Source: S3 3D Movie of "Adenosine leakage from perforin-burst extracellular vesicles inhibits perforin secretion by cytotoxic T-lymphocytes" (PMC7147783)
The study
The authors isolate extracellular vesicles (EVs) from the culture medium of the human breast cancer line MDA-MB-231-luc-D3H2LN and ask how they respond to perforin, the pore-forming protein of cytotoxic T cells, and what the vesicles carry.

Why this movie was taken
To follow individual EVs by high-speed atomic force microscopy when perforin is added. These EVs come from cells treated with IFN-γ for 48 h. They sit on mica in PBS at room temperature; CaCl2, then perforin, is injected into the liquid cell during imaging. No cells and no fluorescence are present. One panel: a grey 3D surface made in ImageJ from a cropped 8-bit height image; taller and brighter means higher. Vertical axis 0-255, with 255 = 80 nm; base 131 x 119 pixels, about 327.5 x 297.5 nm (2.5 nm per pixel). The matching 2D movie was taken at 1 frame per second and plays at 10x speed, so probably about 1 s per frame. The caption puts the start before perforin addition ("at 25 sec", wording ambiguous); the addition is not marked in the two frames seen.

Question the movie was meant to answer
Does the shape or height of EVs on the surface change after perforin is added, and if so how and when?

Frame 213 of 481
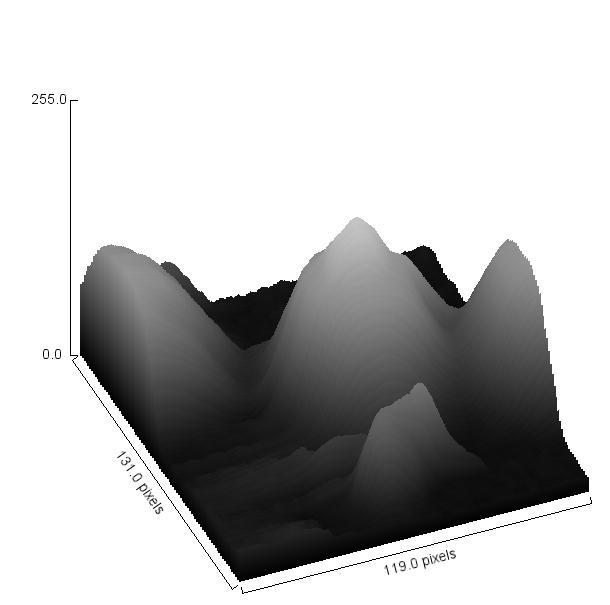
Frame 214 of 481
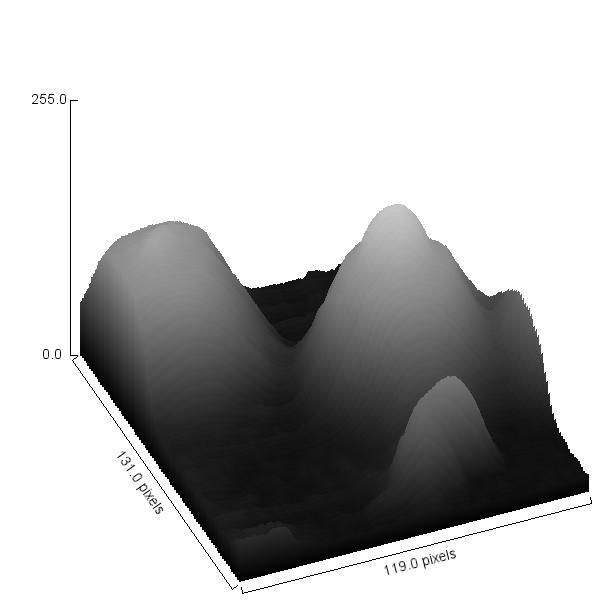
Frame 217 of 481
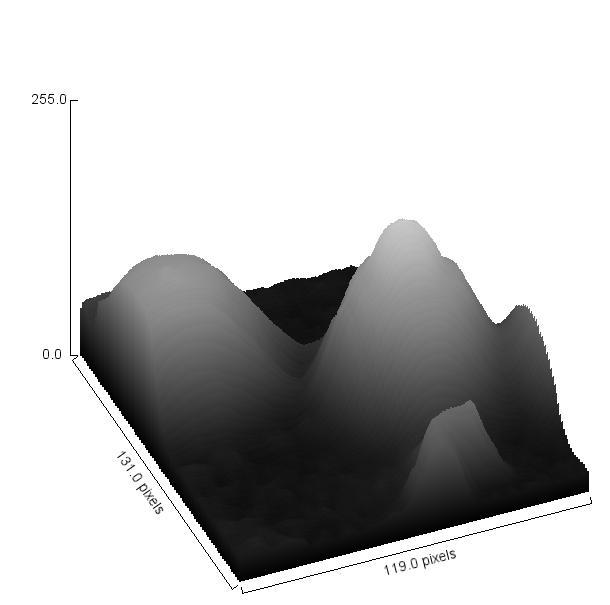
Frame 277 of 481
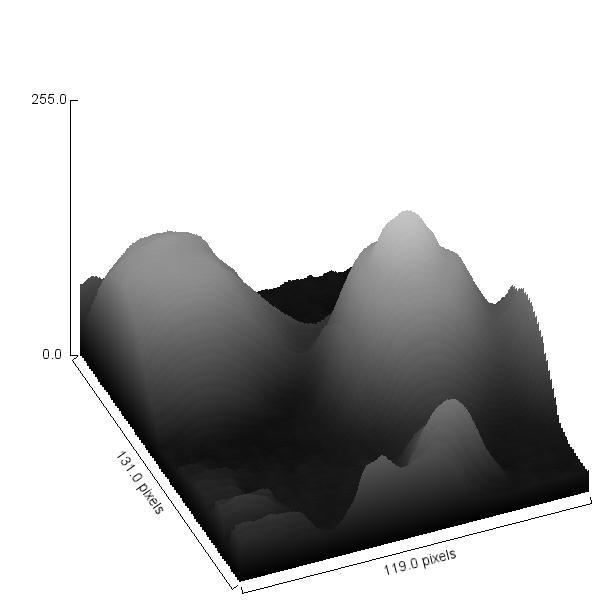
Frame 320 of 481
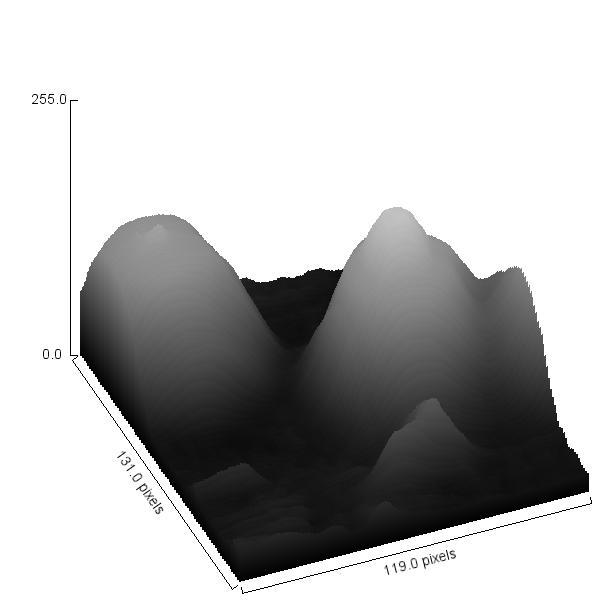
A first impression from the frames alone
Two kinds of collapse: slow lowering at nearly fixed width, then sudden spreading at nearly constant volume. By the measurements in the notes, the EV falls from about 72 to 48 nm between 189 and 447 with little widening. It then falls to about 31 nm by 457 while its outline widens by about a fifth. If volume scales roughly as height times width squared (inference), the slow phase loses about a third of the apparent volume, whereas the fast phase nearly conserves it. That fits gradual leakage that leaves slack membrane, followed by a loss of tension or cortex-like support that lets adhesion spread the vesicle. It then rests near 30 nm for about ten frames before the hole opens. Leakage, spreading and rupture may thus be separable steps.

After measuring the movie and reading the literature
Vesicle loses volume in its final sudden drop
One tumour-cell vesicle given perforin sinks in slow steps for about four minutes and then drops abruptly just before it bursts, and because the abrupt drop loses roughly a fifth of its apparent volume, the idea that it merely spreads out at constant volume does not hold.

First the limits: one vesicle, one fast drop (1 of 1). Whether it leaks, and whether perforin is the cause, could not be tested: there is no dye and no force record, and 3 of 3 calcium-only vesicles also sink.

A pierced vesicle might leak, go slack, spread, then tear. The first reader saw such steps in the tallest vesicle: slow lowering at fixed width, then sudden spreading at constant volume. I tested this on the uncropped 2D recording of the same event.

The 3D movie misleads somewhat: its grey is the mean of a kinked gold palette, so heights are distorted and the shoulders are partly artefact. I inverted the palette, assuming it is linear in height, as the colour bar suggests.

The two rates are real. Height holds near 72 nm, steps to 63 nm, pauses near 62 nm until about frame 345, sinks to 48 nm, then falls at 2.5 nm/s over 451-457 and rests near 30 nm. Neighbours keep their height.

The constant-volume claim fails for this event. Apparent volume falls to 0.76, or 0.83 after eroding a 25 nm tip; with other baselines and with the debris included it is 0.72-0.83, while the neighbours read 1.05 and 1.01. Much of the widening comes from the half-height cut moving down: area at a fixed 10 nm rises 2%. Against my reading, one flank rises and a union mask gains 6-11% at 5-10 nm, so some spreading is allowed. Upper-surface area is nearly kept, as expected for a bilayer. In the slow phase raw volume falls 25-37%, but neighbours lose 2-26% too; net 15-27% (inference).

In S5 one other perforin-treated vesicle sinks 51 to 38 nm at fixed footprint with 25% volume loss, then loses about half in one frame. The calcium-only vesicles widen and keep volume within 9%. Two vesicles in S2 tear without sinking.

My reading (about 60%): one deflation at two rates on a nearly fixed footprint, the faster a larger leak before the tear. Leakage is inferred. Softening under the tapping tip remains open (about 20%).

The source reports shrinkage before bursting and arrows it in Fig 1B and S2 Fig B; S3 Fig shows only diameters. I found no rates, volume or footprint there. Melittin's 'phased shrinkage' of giant liposomes is a related known pattern. What is left as new is a set of measurements on one vesicle and an unmatched contrast with calcium.

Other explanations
(1) First reader's view, fast phase as adhesion spreading at constant volume: about 10%. FOR: half-height width +16%, the upper-left flank rises, union-mask area +11% at 5 nm. AGAINST: volume falls 17-26% in every variant tried, including one that adds the debris; this was the reader's own refuting test. Some spreading together with leakage is allowed.
(2) The vesicle softens and the tapping tip indents it more, so part of the apparent loss is compression: about 20%, and may add to the main explanation. FOR: PMC7396484 says tapping can deform soft vesicles by tens of nm; the source says EVs could be destroyed depending on AFM settings. AGAINST: neighbours keep their height. No test possible.
(3) Slow lowering is ordinary settling in calcium, not perforin: cannot be excluded for the height loss. FOR: in S1, 3 of 3 calcium-only EVs sink (58 to 42, 51 to 46, 47 to 40 nm). AGAINST: there half-height area rises 36, 15 and 14% and volume changes by -9, 0 and -1%; but S1 is one sample of vehicle EVs at 5 nm pixels.
(4) Rendering or scan artefact: rejected for the two rates; true for the 3D scale and for height x half-width squared as a volume. A shared drift in scan or tip contributes to the slow-phase loss.

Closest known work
Nearest: PMC7147783 (source, opened): same EV, reports shrinkage before bursting; gives no rates, volume or footprint. PMC7396484 (opened): AFM protocol for liposomes and EVs; says area rather than volume is expected to be conserved on spreading and that tapping deforms soft vesicles; no pore former, no time course. PMC3705284 (opened, passages): melittin on giant liposomes, 'phased shrinkage' in which slow changes are followed by rapid decrease in size; similar slow-then-fast outline, but a peptide, free giant liposomes, light microscopy and surface particles. PMC4841516 (opened, passages): listeriolysin O by HS-AFM on model membranes, plus dextran uptake by giant vesicles; no shrinking vesicle followed by AFM in the passages read. PMC6804747 (not opened; abstract): AFM of perforin pores in cell membranes. Left as new: only the measured rates, volume and footprint of one perforin-treated EV and the contrast with calcium-only EVs. Eight searches (titles and abstracts only) found no such measurement.

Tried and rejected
Mean-RGB heights as in the 3D movie: non-linear. Half-height width as a measure of spreading: its cut moves with the peak. Spliced or repeated frames as the cause of the drop: no near-identical frames, no jump at 451-457; jumps at 20, 32-33, 56-57, 127, 214, 216, 321, 370, 479-481. Volume above 5 nm for the left EV: noisy because streaks join its mask, replaced by volume above 10 and 15 nm. My earlier estimate of net slow loss (20-25%) is widened to 15-27% by a check. First S1 tracker failed, replaced. S1 after frame 280 set aside (scan jump at 272-274), although the tall EV's volume then reads higher (803k, 909k). S2 values after its burst not used.

